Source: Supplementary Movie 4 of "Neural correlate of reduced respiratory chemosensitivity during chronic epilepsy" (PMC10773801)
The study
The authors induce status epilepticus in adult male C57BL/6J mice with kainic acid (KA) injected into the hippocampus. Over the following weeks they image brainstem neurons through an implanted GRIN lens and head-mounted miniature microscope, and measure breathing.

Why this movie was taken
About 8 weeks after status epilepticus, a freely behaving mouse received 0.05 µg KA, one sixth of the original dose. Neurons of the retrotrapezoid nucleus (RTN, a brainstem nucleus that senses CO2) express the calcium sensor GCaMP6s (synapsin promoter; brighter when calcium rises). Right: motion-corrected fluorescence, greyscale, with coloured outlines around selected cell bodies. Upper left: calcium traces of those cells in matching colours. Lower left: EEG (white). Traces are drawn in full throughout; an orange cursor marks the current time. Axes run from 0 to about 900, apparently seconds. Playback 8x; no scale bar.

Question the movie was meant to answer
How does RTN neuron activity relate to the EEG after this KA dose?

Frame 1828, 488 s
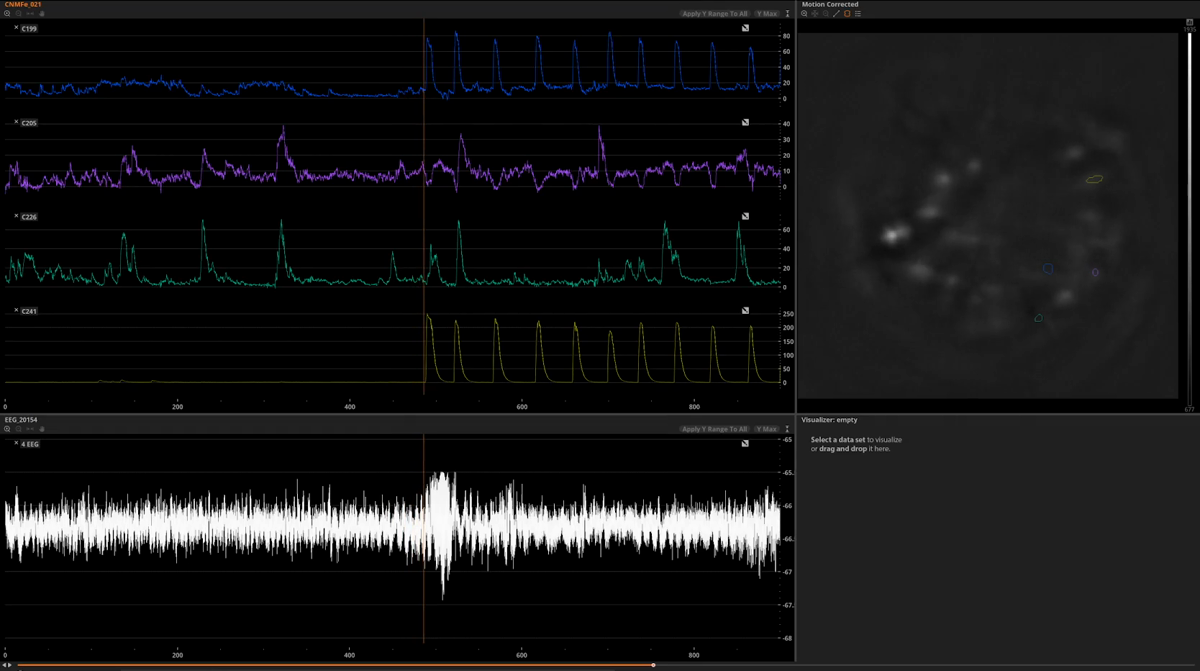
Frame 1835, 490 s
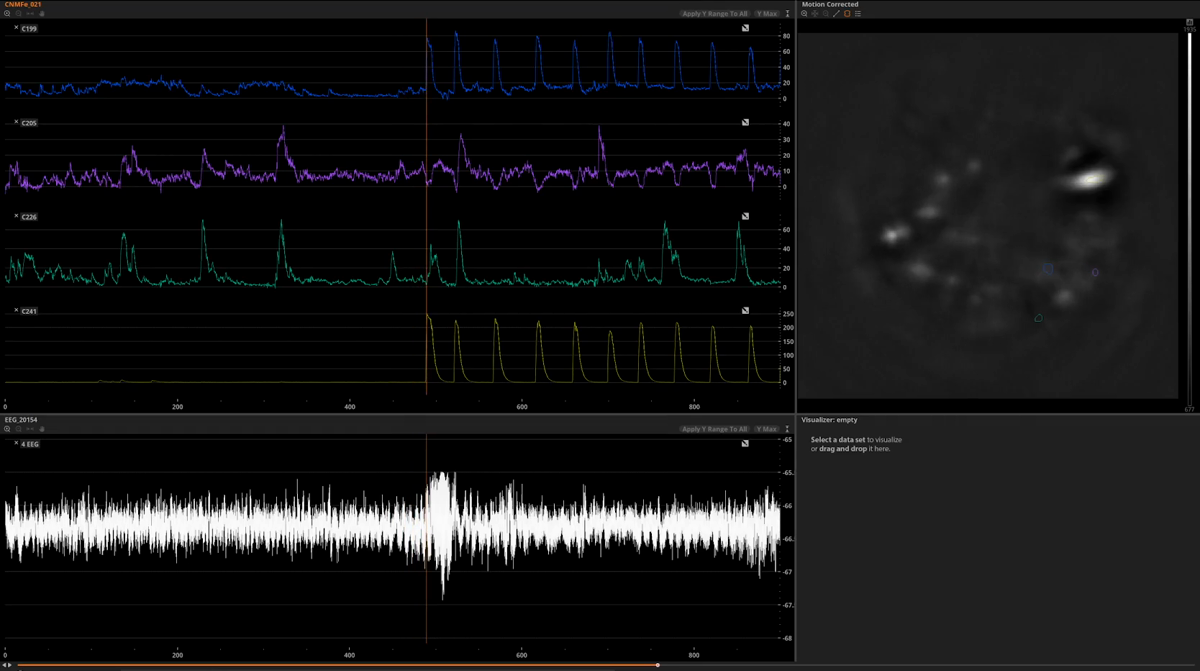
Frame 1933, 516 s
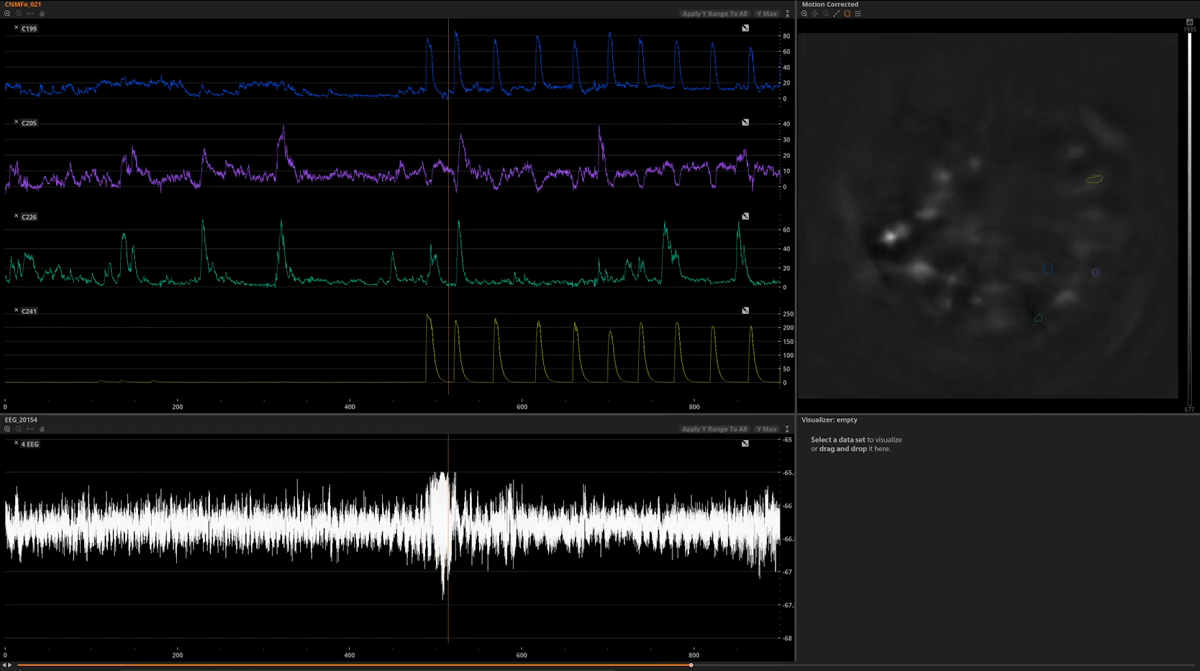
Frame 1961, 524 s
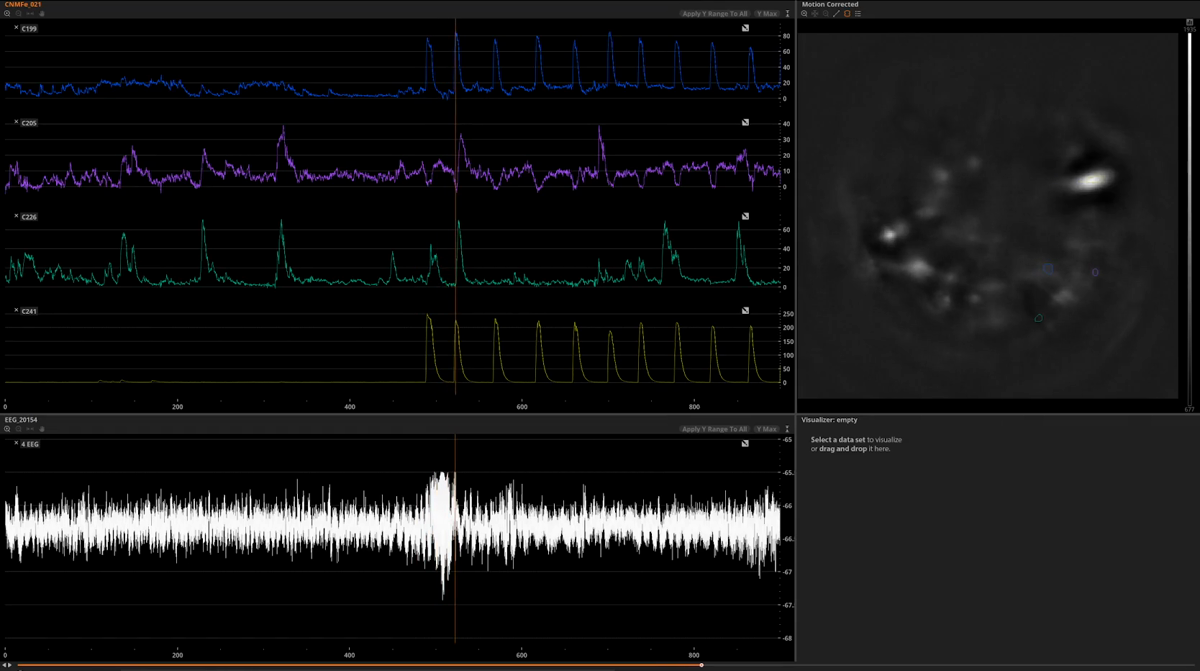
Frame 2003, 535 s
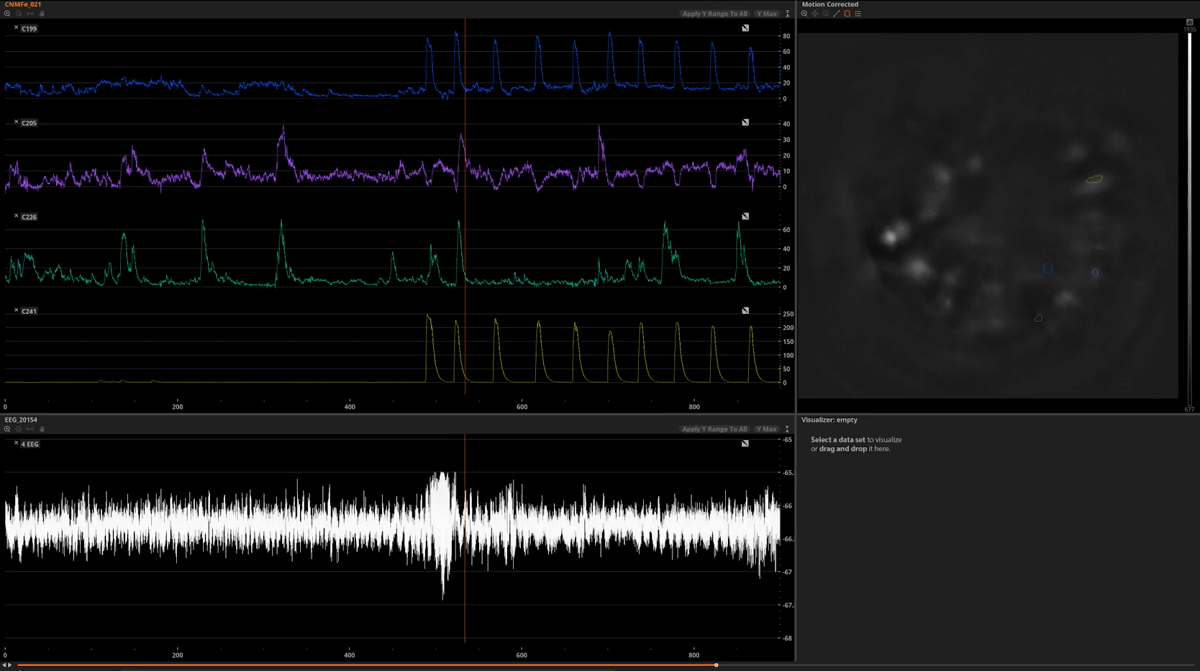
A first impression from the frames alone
A neuron silent for 490 s switches on at EEG burst onset, then cycles every 32–50 s for more than six minutes after the burst. Frames: C241 is flat and dark until 489 s and is the brightest cell by 490 s. It then gives ten completed discharges and the start of an eleventh, with ignitions near 490, 522, 567, 617, 659, 702, 736, 777, 819, 864 and 899 s. After the burst the EEG is mostly moderate, and C241 stays silent through the 580–590 s swell. Bright phases are similar in length, with dark rests between. Established: this is far slower than mouse breathing and falls in the roughly 0.02–0.03 Hz infraslow range, which overlaps noradrenergic and sigma-power fluctuations described in mouse NREM sleep. Inference: the burst, or a drive shared with it, may have moved one RTN-region cell between two stable states, from rest to slow bursting. Alternatives are a postictal sleep or arousal rhythm, slow periodic breathing with swings in blood gases, or an aberrant slow calcium event in a cell strongly expressing synapsin-driven GCaMP.

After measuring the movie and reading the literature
Silent brainstem cell starts slow cycling at seizure
In one epileptic mouse, a brainstem cell quiet for eight minutes became the brightest in view as a seizure began, then flashed about every 41 seconds until recording ended, with one nearby patch flashing in step; the cause is untested.

This is one cell, one mouse and one seizure, and the tests that would settle the cause (no-KA sessions, breathing, EMG, blood gases, expression level) cannot be run from these movies.

What is seen is solid. A dark cell near the lens edge becomes the brightest object as the EEG begins to grow. Raw brightness sits at 48 ± 2 grey levels for 485 s, then exceeds 200. It ignites eleven times, 32-50 s apart (mean 40.9 s, CV 0.13), and is still cycling when recording ends. Tissue shift is 0.2 pixel and clipping is negligible. The first event comes about 15-20 s before the EEG peak, the second as the burst ends, and none falls in the 580-590 s swell.

The first reader missed that the cell is not alone. Of 33 cell-like spots, 3 follow the cycle strongly: C241 and two in one patch containing C199, about 98 pixels away. Two neighbours in that area follow weakly, and 28 do not follow strongly or go negative in the filter's ring (a check for all). C199's events are shorter and its amplitudes do not track C241's, against an optical copy. Another part of the same patch does track them (rho 0.67), for a copy or for C241's own processes. Whether there are two cells is undecided.

My best reading, about 45%, is that the seizure or a shared drive recruited a small local element into slow discharges outlasting the burst. Self-sustainment and a two-state switch are inference. The main rival, about 30%, is abnormal calcium in a heavily labelled cell; the published GCaMP microwaves are hippocampal and not rhythmic, but this cell's health is unknown. A sleep, breathing or isoflurane-emergence rhythm is about 20%: locality argues against it, and my EEG-envelope test was negative but weak.

No other movie repeats it (0 of 3). Movie 3 has one RVLM cell silent until late in a burst, then active for about 35 s. Movie 2 has a modest shared 23.5 s peak in 3 of 4 RVLM traces that were active already. Movie 1, the other RTN movie, shows none in 2 traces tested.

The paper prints the pattern: 2 of 10 traces in Figure 2C cycle, under the label of aberrant activity. It reports no group change in RTN activity at these low doses. Supplementary Figure 3 could not be opened. The nearest other paper opened, PMC9643001, shows KA seizures activating RTN cells without such cycling in the passages read. What is left as new is the slow, regular, outlasting repetition in a single case: a lead for controls, not a finding.

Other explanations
1. Aberrant calcium cycling in a high-expressing or injured GCaMP6s cell: about 30%. For: AAV9-syn-GCaMP6s at 1e13, at least 8 weeks; far brighter than other cells; local. Against: 488 s of silence and onset with the EEG. Published GCaMP microwaves are hippocampal, travelling and not rhythmic. Cannot be tested: nuclear filling is not resolvable here.
2. External slow drive (NREM-type noradrenergic rhythm, periodic breathing, emergence from isoflurane): about 20%. For: 0.024 Hz is in range; isoflurane was used just before recording. Against: only 3 of 33 spots follow. EEG-envelope locking was not found (p 0.26), but the test is weak: an added 30% modulation reached only p 0.044.
3. Artefact: under 5% for C241.
C199 as a separate cell: undecided. Against optical copy: events 6.4 versus 8 s wide; amplitude ratio 0.093-0.136, not correlated with C241 (rho 0.25, p 0.49). For copy or shared processes: region R3 in the same patch tracks C241 amplitude (rho 0.67, p 0.03; ratio 0.056-0.069), and R3 and R4 share C199's waveform.

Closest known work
Nearest opened other than the source: PMC9643001 (passages). Same group, RTN GCaMP6 in anaesthetised mice after systemic KA; fast transients and slow sustained rises linked to breathing changes. Same: KA seizures activate RTN cells. Left as new: regular ~41 s repetition outlasting the burst.
PMC10773801 (source; opened): the same traces plotted, cycling not analysed in passages read.
PMC11265795 (passages): synapsin-AAV GCaMP microwaves, hippocampal, travelling, no rhythmicity; different.
Not opened, search openings only: PMC8167095 (cultured hippocampal neurons, synchronized rhythmic calcium transients after transient zero magnesium; insult then rhythm, different preparation); PMC11968106 and PMC13524380 (0.01-0.03 Hz and ~0.02 Hz NREM rhythms; similar rate, state-wide); PMC9035526 (brainstem spreading depolarization after seizures; different event).

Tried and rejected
Motion: 0.2 px in events. Display clipping: 3 pixels in one event, none in ten; saturation of GCaMP itself not excluded. Repeated frames: 2% near-identical successive frames overall; the flat tops of a few samples in a check may reflect held frames. Whole-field rhythm: 3 of 33 spots follow. EEG-envelope locking: not detected, weak test. Strictly one cell: not kept, because the C199 patch cycles too. Earlier cycling at the C241 spot: four irregular bumps with another footprint. All ten literature searches used; none matched the combination.

